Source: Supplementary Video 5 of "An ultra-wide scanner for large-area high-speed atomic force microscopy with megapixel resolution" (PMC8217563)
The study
The authors build a wide-range sample scanner for high-speed atomic force microscopy (HS-AFM), in which a fine tip taps over a surface to map its height, and test it on a calibration grating, collagen, annexin A5 crystals, lipid membranes and living cells.

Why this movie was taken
It is the live-cell test. The peripheral region of a living primary mouse fibroblast, grown on a glass stage, is scanned in culture medium (DMEM with 20 mM HEPES, pH 7.4). No treatment or fluorescent label is described; colour shows surface height, brighter being higher. Left: topography after background subtraction (full height range 1.7 µm). Right, labelled "flattened": the same scan processed to remove the overall cell shape and bring out the cortical cytoskeleton under the membrane. A white circle marks a region chosen by the authors. Each panel covers about 27 x 16 µm (450 x 270 pixels). One frame every 20 s; printed clock 0 to 320 s. No scale bar is visible in the first and last frames.

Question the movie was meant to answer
What changes, if any, can be followed over time at the surface and in the cortical cytoskeleton of a living cell, locally and across the wide field?

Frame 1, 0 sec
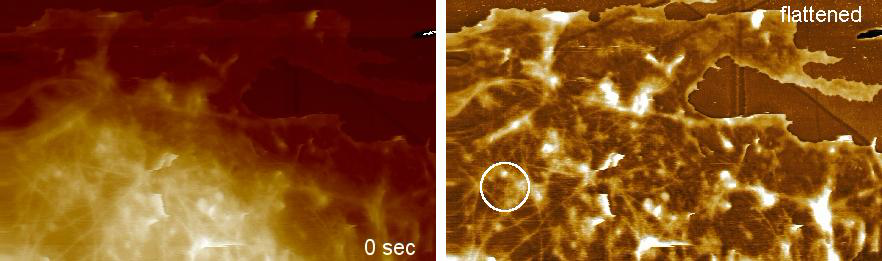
The thin margin of a spread mouse fibroblast is being probed, where the plasma membrane lies over a cortex of crosslinked actin filaments and myosin II. In fibroblasts generally, actin polymerisation pushes the edge outward, myosin pulls on the network and bundles it into stress fibres, and filament turnover over seconds to minutes lets the cortex remodel while still holding the membrane up. The tip feels height, and because the membrane is soft it drapes over stiffer structures beneath, so fibres stand out as ridges without any label. Repeated scans can therefore ask whether the network, the surface protrusions and the edge change.

At 0 s the cell is well spread. It rises from a thin, irregular margin on bare glass toward a thicker interior, and a thin sheet beyond a glass-floored gap could belong to this cell or a neighbour. Fine fibres cross into a mesh over the interior, with thicker straight cables, probably actin bundles. Bright mounds may be small ruffles, protrusions or organelles pushing up the membrane; some sharp-edged patches may be tip-tracking errors. The circled cortex holds one compact bump and a broader raised patch beside lower mesh. One frame cannot show which of these are dynamic.

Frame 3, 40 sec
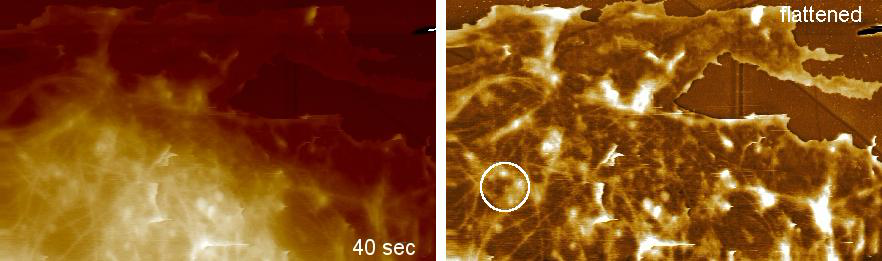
The cell is retracting its thin margin at several places while the cortex remodels on a scale of about a micrometre. The glass-floored gap lengthens inward by nearly 0.9 µm, and its rounded inner end narrows to a point. On the far side of the thin sheet, a notch in the outer edge widens from about 0.7 to 1.2 µm, and beyond the gap the thicker cell's border draws back about 0.3 µm beside a tall, curled rim. These edges move in different directions relative to marks on the glass, so stage drift cannot explain them. Probably adhesions are releasing and myosin tension is pulling the sheet back; two overlapping cells separating, or the tip disturbing a weakly attached sheet, would look similar.

Over the interior, the straight cables persist, as expected of crosslinked bundles under tension, while small raised patches turn over. Just outside the circle a bump sinks steadily, as does a bright node toward the cell centre, while on the circle's side away from the gap a faint patch rises into a compact mound. Local actin assembly and disassembly could do this, but height alone cannot exclude vesicles moving beneath the membrane.

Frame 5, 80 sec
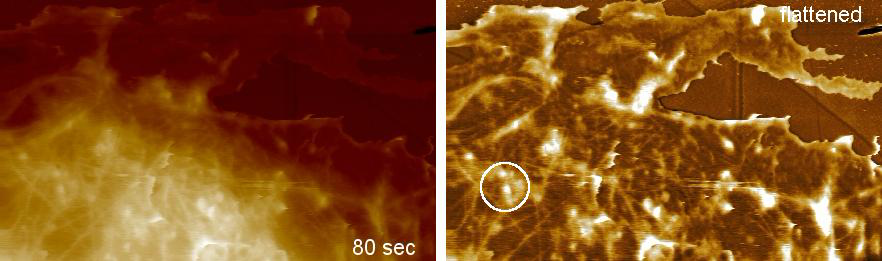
The cell is building a new raised structure in its cortex while the thin margin goes on retracting. In the circle, where the membrane lay low at 40 s, a spot roughly half a micrometre wide arises within one scan, then brightens and lengthens into a short rod about 1 µm long. The older bump beside it stays in place, while the spot on the other side dims, so the whole area is not simply lifting. Local actin assembly, probably Arp2/3- or formin-driven, could push the membrane up this fast; a vesicle rising beneath it, or a short membrane fold, could look the same.

The gap's inner tip advances another 0.9 µm in two similar steps, about 20 nm/s, which suggests progressive peeling or adhesion release rather than one abrupt detachment. The notch in the outer edge widens too. Farther along, the thicker cell's border hollows into a concave arc between a raised point and the curled rim, which now stands out over glass as a narrow strand. Such an arc is what tension between remaining anchors would produce. The long cables persist, so the cortex remodels locally on a stable framework.

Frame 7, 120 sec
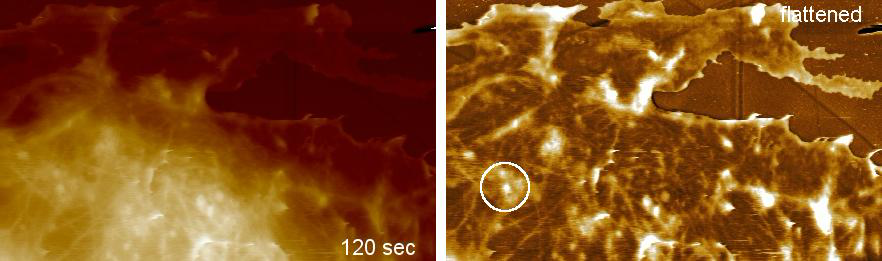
The cortex trims the structure it has just built but keeps its core. In the circle, the rod's tail sinks within one scan, leaving a compact spot about half a micrometre wide that is as tall at 120 s as at 80 s, while the older bump beside it sinks slightly. The elongated form was therefore brief, but the raised core is lasting, as a stabilised actin focus or a vesicle held beneath the membrane would be. Below and inward of the circle, another bump that stood out at 80 s drops to a faint swelling. Nearer the cell centre, a jagged ridge subsides, its outer part thinning to a fine line. This is probably a ruffle or fold flattening, although tip-tracking errors exaggerate its sharp edges.

The gap's retraction slows abruptly: its tip gains about 0.3 µm by 100 s and then nearly stops, while its pointed end opens into a blunt one. It now abuts the tall mounds, where surviving adhesions or thicker cortex may be resisting. The outer-edge notch keeps opening, to more than 2 µm, and the free strand beyond the gap bends over toward the cell, so release continues elsewhere. The long cables still hold.

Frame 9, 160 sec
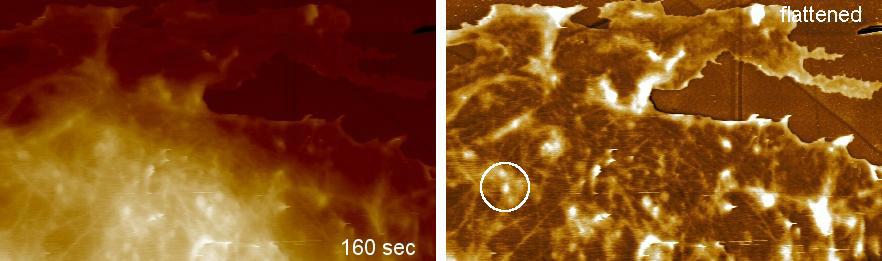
The cortex raises again a bump that it had let sink. Below and inward of the circle, the faint swelling at 120 s grows over two scans into a compact, bright bump about half a micrometre wide by 160 s, at the same place where a bump stood at 40-80 s and had faded by 100 s. Its neighbours keep their places, so this is local. Renewed rise at a fixed site fits repeated bursts of actin assembly at one nucleation site, although a vesicle pressing up and moving away, or changing contact with the tip, would look alike. In the circle, the central spot stays raised and the patch beside it softens; no new rod forms.

The blunt tip of the gap only creeps, about 0.1-0.2 µm in 40 s. Behind it, separate mounds join into a continuous ridge running up along the free edge, probably where pulled-back membrane and cortex pile up. Farther along the thicker cell, the narrow strand has folded away by 140 s and the border there has drawn back nearly 1 µm since the start, leaving a pointed spike between concave stretches. The straight cables remain in place.

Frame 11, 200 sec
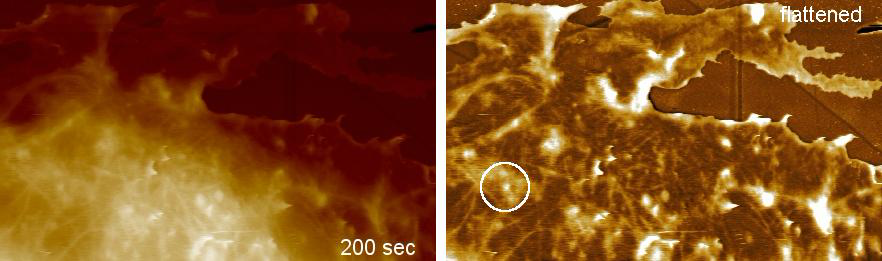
The cortex is lowering the recurrent bump inward of the circle, and the sheet's edge moves only slowly. The bump loses height by 180 s and stays as a broader, dimmer swelling at 200 s, a gradual decline that roughly mirrors its two-scan rise. Such a rise and fall fits focal actin assembly followed by disassembly, but a vesicle approaching and leaving the membrane would give the same height record. The spot in the circle behaves differently: it has stayed raised since 60 s and only softens slightly here, so the two bumps need not share a cause.

Just inward of the circle's upper side, a fine fibre about 1 µm long emerges by 180 s and remains at 200 s. It may be newly bundled actin, or an existing fibre exposed as the overlying membrane settled.

The gap's blunt tip advances 0.1-0.2 µm and the ridge beside it holds its shape, while the outer edge of the sheet goes on receding: its notch reaches about 2.7 µm across. Tension and adhesion are therefore nearly balanced at the gap but not everywhere. The long cables persist.

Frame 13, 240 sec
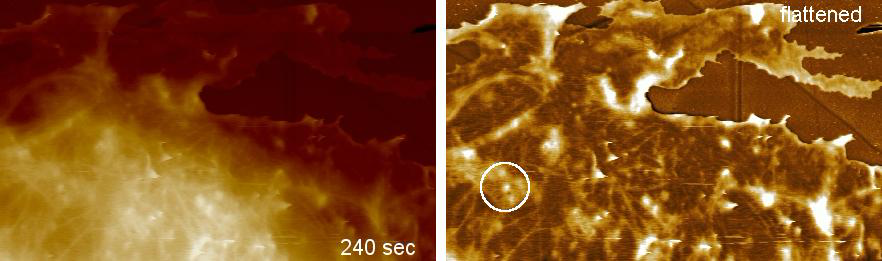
The cortex keeps redistributing its height locally, raising one mound while lowering another a few micrometres away. On the circle's side away from the gap, the compact mound spreads in two steps to roughly twice its width, and the surface beside it brightens. Probably actin is being added at its flank, though membrane folding or an organelle moving beneath would look similar. Between the circle and the thick interior, the bump already declining at 200 s flattens into a dim patch by 220 s, completing a fall spread over about a minute. In the circle, the central spot persists without a lasting change, while a streak below it condenses into a separate spot.

The fine fibre seen at 200 s is hardly traceable at 240 s, so it was short-lived or is covered again; scan streaks nearby limit certainty. The long cables hold. The gap's tip creeps another 0.1-0.2 µm, and the notch in the sheet's outer edge reaches about 3 µm across, so tension still exceeds adhesion along the thin margin.

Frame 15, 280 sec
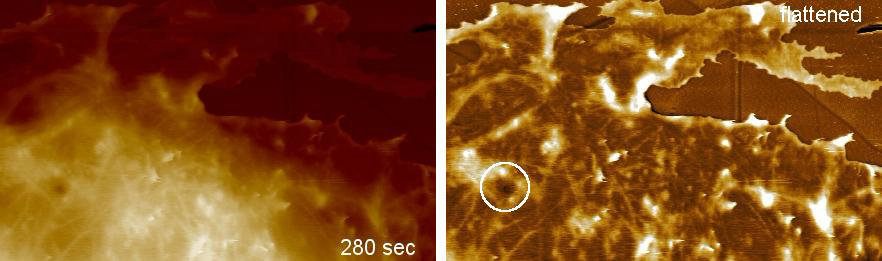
The cell opens a pit in its surface where the spot in the circle had stood since 60 s, and then begins to close it. Within one scan the spot gives way to a sharp hole about half a micrometre wide, set in a depression a little over 1 µm wide. By 280 s the hole is shallower and more diffuse. The pit also appears in the unflattened topography, so the flattening did not create it. The band beside it that brightens toward the nearby mound is different: it barely rises in the unflattened topography, so most of it is probably a flattening effect, and it is no evidence of actin recruitment.

A vesicle or vacuole fusing with the plasma membrane and emptying would explain spot, sudden pit and slower refilling, but it would have to be large and open wide: in mouse embryonic fibroblasts, lysosomes fuse through pores under 30 nm (PMC439782). The pit is also larger than the 150-400 nm clathrin-coated pits seen by high-speed AFM in COS-7 cells (PMC5953504). A macropinocytic cup, local cortex rupture, or tip puncture followed by repair remain possible.

The cables persist and the gap's tip barely moves, so the surrounding framework holds.

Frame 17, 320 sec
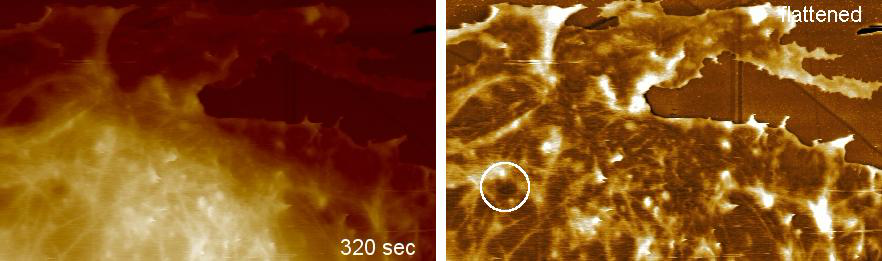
The cell fills the pit only partly, and a neighbouring mound collapses. In the circle the sharp core fades by 300 s, but a depression a little over 1 µm wide remains at 320 s with no bump returning; most of the shallowing came early, and little follows. Abrupt opening followed by incomplete refilling still fits a compartment that emptied at the surface, with membrane flattening and cortex probably rebuilding beneath; a mechanically made hole that reseals would look similar.

On the circle's side away from the gap, the mound that had built up over several minutes loses its peak between 280 and 300 s, and by 320 s an area about 2 µm wide has sunk, in the unflattened topography too. Loss of supporting actin, or an organelle moving away, could do this. Fine fibres there and deeper in the cell stand out more clearly at 320 s, probably because the membrane drapes more closely over them or the tip presses slightly harder: in COS-7 cells a 5% larger cantilever amplitude made the cortical network more visible (PMC5953504).

The gap's tip creeps at most 0.2 µm, the notch in the outer edge widens to about 3.3 µm, and the long cables persist, so the margin still yields slowly around a stable framework.

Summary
The fibroblast combines a locally restless surface with a durable framework: actin cables keep their places while the membrane and cortex between them rise and sink over tens of seconds to minutes. The thin margin retracts at several places. The gap's tip advances about 2 µm in the first 100 s (about 20 nm/s), then only about 0.6 µm by 320 s, as mounds along its edge join into a ridge. Meanwhile a notch in the sheet's outer edge widens steadily from about 0.7 to 3.3 µm, and beyond the gap the thicker cell's border draws back about 1 µm, mostly by 140 s, as a narrow strand folds away. Tension and resistance probably came close to balance at the gap, but not everywhere.

In the circle, a spot arises at 60 s, is briefly rod-shaped at 80 s, and stays raised until 240 s. A pit replaces it at 260 s, partly fills by 280 s, and remains as a broad depression at 320 s. A second bump nearby is high at 40-80 s, low at 100-120 s, high again at 160 s, and declines by 220 s. A mound on the circle's other side builds up over about four minutes and collapses after 280 s. Height alone cannot tell actin assembly from vesicles or membrane folds.

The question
The movie answers it partly. It shows clearly that local and wide-field changes can be followed together: margin retraction throughout, the long-lived spot and its replacement by a pit, and the rise and fall of neighbouring bumps, all while the long cables persist. Neighbouring features and marks on the glass hold their positions far better than the retracting edges, so drift does not explain these events.

Cortical dynamics are less clear. Fine fibres come and go, but changing membrane drape or tip force could hide or expose them, the flattening can brighten the surface beside a deep pit, and scans 20 s apart miss faster assembly. The molecules are unidentified, and with no control for tip force, we cannot say which changes are spontaneous.

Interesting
First, the pit opens where a raised spot had stood for about three minutes. This could be a large compartment fusing and emptying, a macropinocytic cup, or a wound made by the tip. It is larger than clathrin-coated pits seen by high-speed AFM in COS-7 cells, which measure 150-400 nm (PMC5953504). I am confident of the sequence, but not of the cause. Simultaneous HS-AFM and fluorescence with a pH-sensitive vesicle marker, extracellular dextran and a membrane-damage dye, at several tip forces, would separate these.

Second, raised structures follow different courses: one bump rises and falls repeatedly at one site over about a minute each way, one spot appears within a scan and lasts, and the mound builds slowly but loses its peak within one scan. They may have different causes, such as bursts of actin assembly and moving organelles. My confidence is low to moderate, because there are few events and sampling is coarse. Faster scans with labelled actin and vesicles, with and without Arp2/3 or formin inhibitors, would test this.

Third, the retracting border becomes scalloped from about 60-80 s onward, with raised points between concave stretches. The points may be adhesions resisting tension while the free edge pulls in. I am sure of the shape, less of its cause; several edges retracting together could also be a response to scanning. Labelled paxillin, myosin II inhibition and an unscanned neighbouring edge would test it.

